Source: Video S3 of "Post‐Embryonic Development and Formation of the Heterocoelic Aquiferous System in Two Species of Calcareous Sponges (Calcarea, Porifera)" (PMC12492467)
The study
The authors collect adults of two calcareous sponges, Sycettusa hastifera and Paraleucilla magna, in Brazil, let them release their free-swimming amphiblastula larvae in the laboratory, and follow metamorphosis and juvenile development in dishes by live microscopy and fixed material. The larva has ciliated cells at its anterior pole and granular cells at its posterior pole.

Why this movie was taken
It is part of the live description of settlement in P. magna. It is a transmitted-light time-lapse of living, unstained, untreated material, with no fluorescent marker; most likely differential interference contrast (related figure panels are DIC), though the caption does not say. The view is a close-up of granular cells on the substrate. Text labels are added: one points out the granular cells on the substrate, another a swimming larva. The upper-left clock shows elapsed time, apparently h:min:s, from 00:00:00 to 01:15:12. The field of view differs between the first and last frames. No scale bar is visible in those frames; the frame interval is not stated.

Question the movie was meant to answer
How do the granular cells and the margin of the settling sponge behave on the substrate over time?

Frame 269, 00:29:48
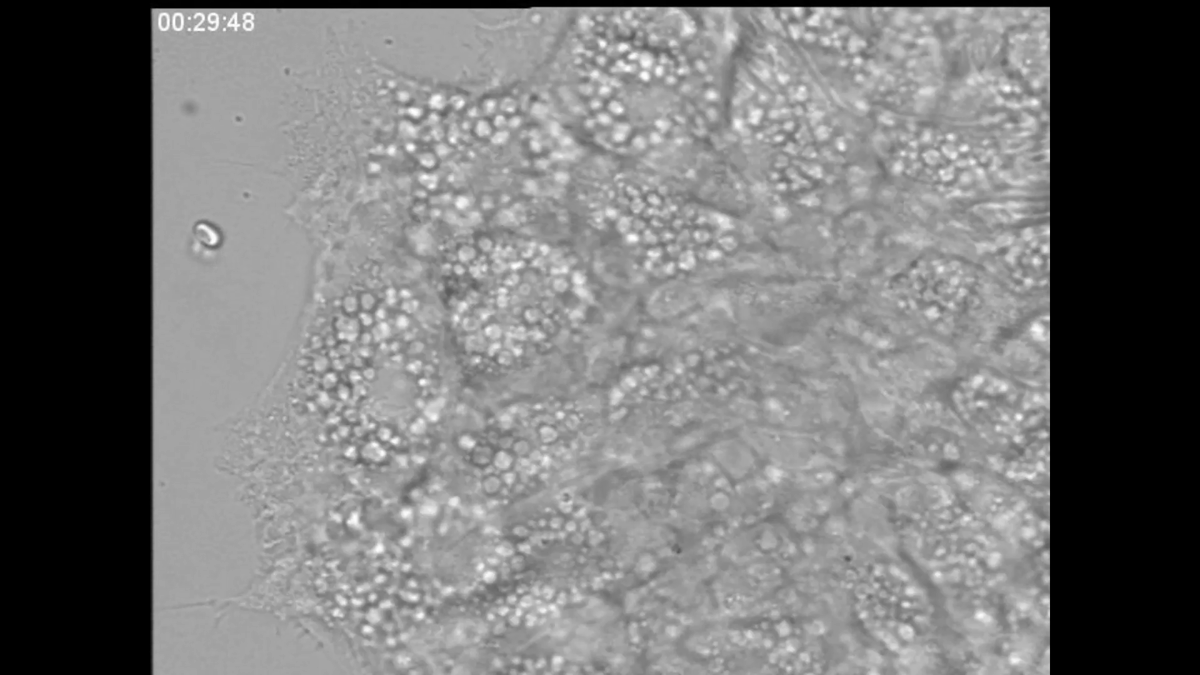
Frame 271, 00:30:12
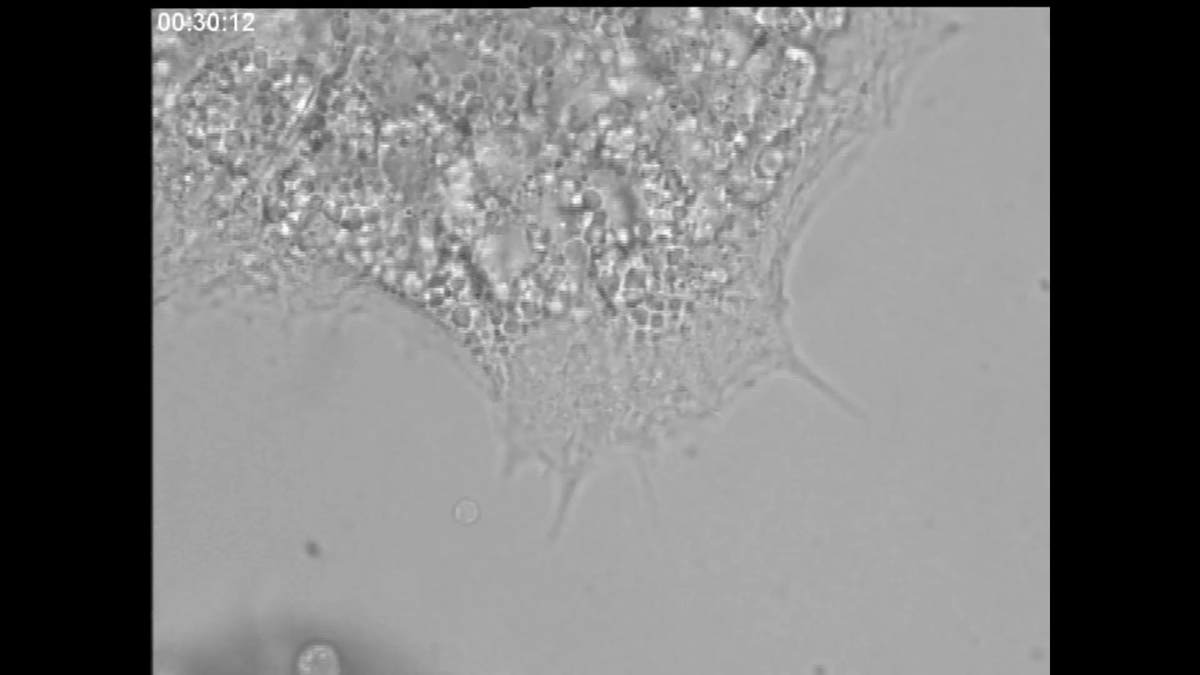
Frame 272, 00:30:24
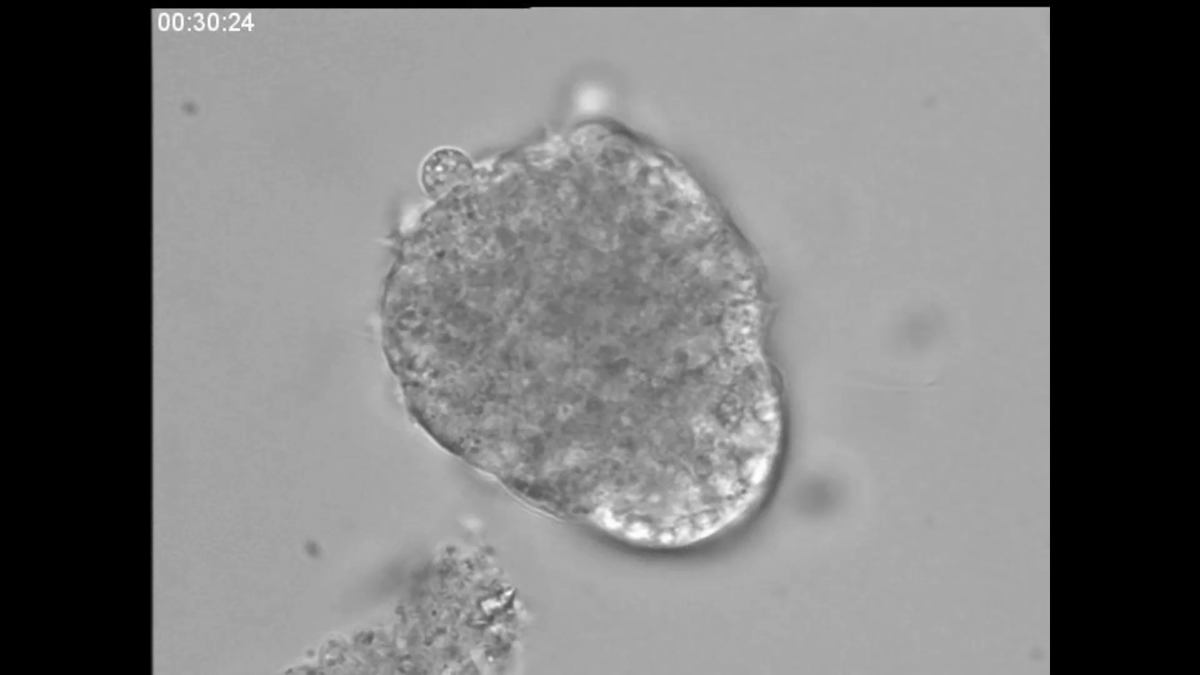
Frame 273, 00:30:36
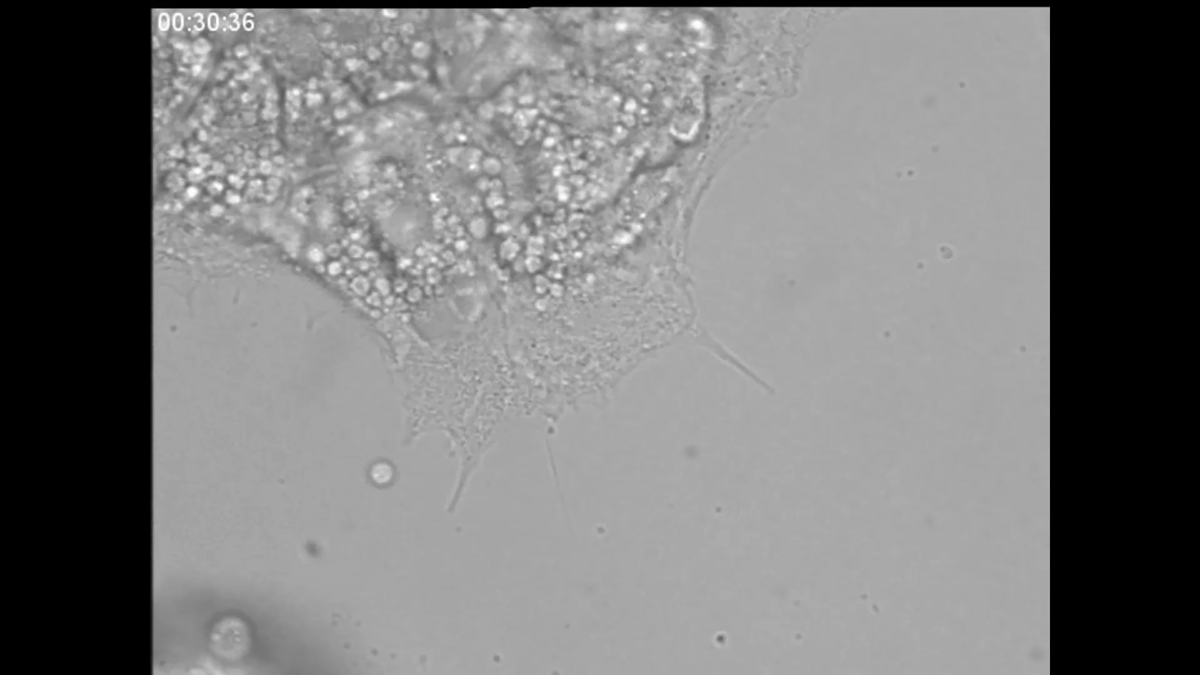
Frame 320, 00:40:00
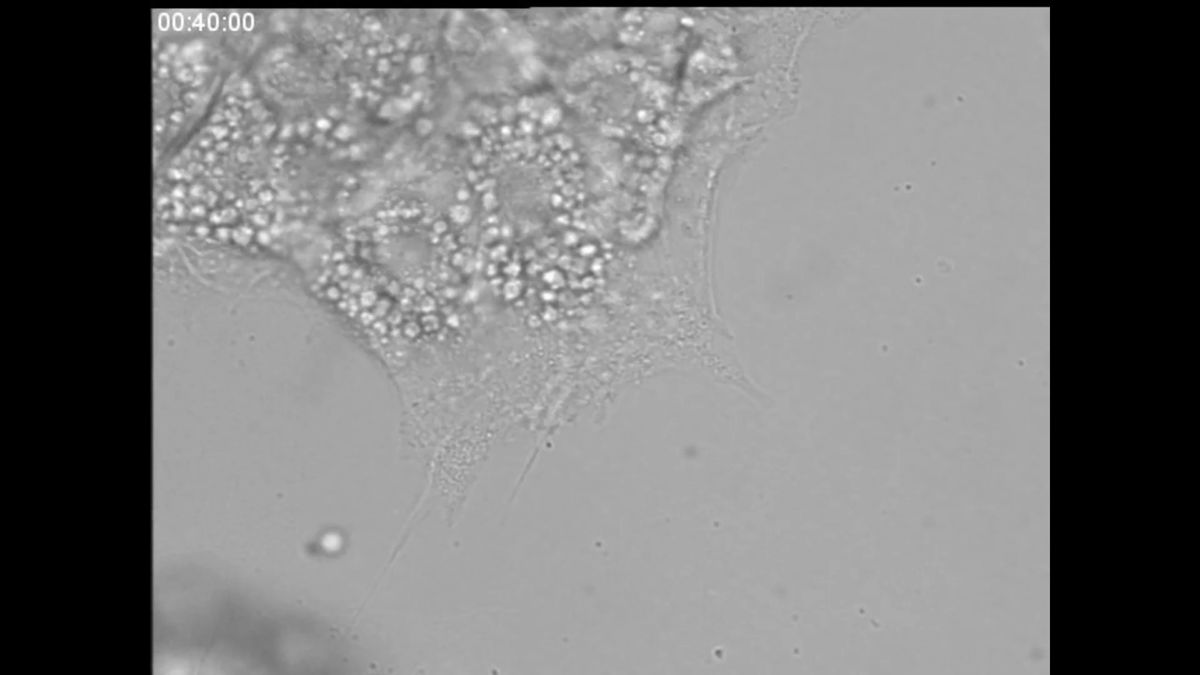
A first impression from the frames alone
A process about a cell body long appears beyond the tip between two frames. Seen: the tapered spike at 00:34:12 gives way by 00:36:24 to a blunt textured tip with a refractile ridge. A faint oblique streak seems to lie beside that tip. At 00:38:36 a straight process extends well beyond the tip at a more oblique angle than the old spike, and the step-by-step notes place its appearance in one 12 s interval without loss of substrate focus. Inference: a raised process already standing off the dish may have swung down onto the substrate, so the sponge may probe above the substrate before anchoring. Very rapid extension is the alternative.

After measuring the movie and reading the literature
Settling sponge's raised arm swings, then anchors
In one newly settled sponge, a thin arm standing off the dish turns from one side of a lobe to the other, and minutes later a long arm appears on the dish there within one frame; whether the sponge or the water moves the arm is not settled.

A newly settled calcareous sponge flattens by pushing out arms from its margin. In Video S3 one such arm, later labelled 'filopodium', seems to come from nowhere: frame 312 shows nothing long beyond the lobe tip, and frame 313 a process of about 143 pixels. The first reader proposed that a raised process had swung down.

Two limits come first. One focal plane cannot follow the process all the way, and it is lost in frames 297-298 and 308-312. And nothing shows that the sponge moves it: a small sphere drifting beside the lobe moves sideways in step with the arm (rho 0.79 over 12 frames; ridge and sphere steps rho 0.47). Water may push both, or the sphere may be tethered to the arm. A neighbouring arm shows no such relation (rho -0.30).

What is seen is still striking. A faint streak lies far to the right in frames 289-290. In 293 a blurred bright rod points 29 degrees right of straight down; it passes the vertical in 295 and points about 38 degrees left by 300. It bends. Its contrast is about four times or more that in other frames at the same places. It is seen at about -45 degrees in 307, and the long arm of 313 lies at -43. Dust specks are unchanged between 312 and 313, so refocusing did not reveal it. The base of the new arm is first bright and blurred, later thin and dark, as expected if it comes to lie on the dish. The lobe then advances along it.

Three new arms in this one animal could be compared. All three are bright first, but only this one appears in a single step; the other two lengthen gradually. The landed arm is about three times longer than any raised part seen. Growth while raised followed by landing fits; extension along the dish alone, above about 1 micrometre per second, is not excluded. The title card and the clock disagree twofold on timing.

The paper reports filopodia for adhesion and pseudopodia for spreading, not this motion. The closest work is on growth cones, whose filopodia are modelled as detaching, rotating and re-attaching; sweeping filopodia are known in mammalian cells. S4, later and slower, shows no repeat in the part checked. The observation is real and the raised arm supported; cause, probing and generality are untested. Fast z-stacks in still water, with free beads as flow markers, would decide.

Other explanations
1. Passive sway, with water moving arm and sphere together (0.45 as cause of the sweep; it does not deny the sweep). For: the correlation in a check. Against: no such correlation for the neighbouring arm. A sphere tethered to the arm would give the same correlation.

2. Very fast extension along the dish between 312 and 313 (0.2). Needs at least ~144 px in 12 s, about 1-1.6 um/s. For: 2 of 3 new arms lengthen, though gradually. Against: the base is bright and blurred at first. Growth in the raised state followed by landing is a mixture that fits well.

3. Two raised processes, one swept and lost, another landing (0.15). Not excluded.

4. Focus shift revealing an arm already there (<0.03): specks unchanged.

5. Splice or stage move (<0.02): splices exist at 270-273 and 397-400, not here; specks and lobe stay registered.

6. Foreign elongate cell (0.04). Such cells visit the margin in S4 (frames 311-317 and 613-617), but look rigid, thick, and leave; this arm bends, tapers, stays and is followed by the lobe.

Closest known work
Nearest: PMC5736583 (opened in part). Growth-cone filopodia rotate, and its model has filopodia detached from a 2D substrate rotating and re-attaching to one side; Dictyostelium protrusions also rotate. Same: a free process changes side, then attaches. Different: neurons and amoebae, 3D stacks, a few deg/s.

PMC8960877 (opened in part): filopodia of several mammalian cell types sweep and rotate, mean 0.37 deg/s on glass, 0.11 in collagen, by actin twisting. Same: sweep about an anchor at comparable speed. Different: activity was tested there, not here; no landing and spreading in the passages read.

PMC13336810 (keyword passages): review of calcareous sponge development; these describe attachment and spreading, not filopodial motion.

PMC4167701 (abstract only): filopodia adhesions mature as the lamellipodium advances.

Left as new: one sponge example of a raised arm changing side, with a long arm then lying on the dish as a spreading track. Ten searches found no sponge paper on this; open text only.

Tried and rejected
My earlier statement that the sphere jitters independently of the arm was unmeasured and is withdrawn: tracking shows they covary. My earlier statement that the streak is absent in 288-292 was wrong: a faint one is present in 289-290, and those frames were among the blanks of a check, at a different place. An unconstrained line search was captured by the sphere and lobe edge and not used; fits from visually placed endpoints replaced it. With the base part excluded, the same fit in 313 picks the dark flank (-3.4), and the sphere spoils the 309-312 null (2.3 to 4.7), so absence there rests on the images. The 299 fit (-63 deg) is a stub. Misplaced speck windows were redone in a check. S4 spikes are passing foreign cells.

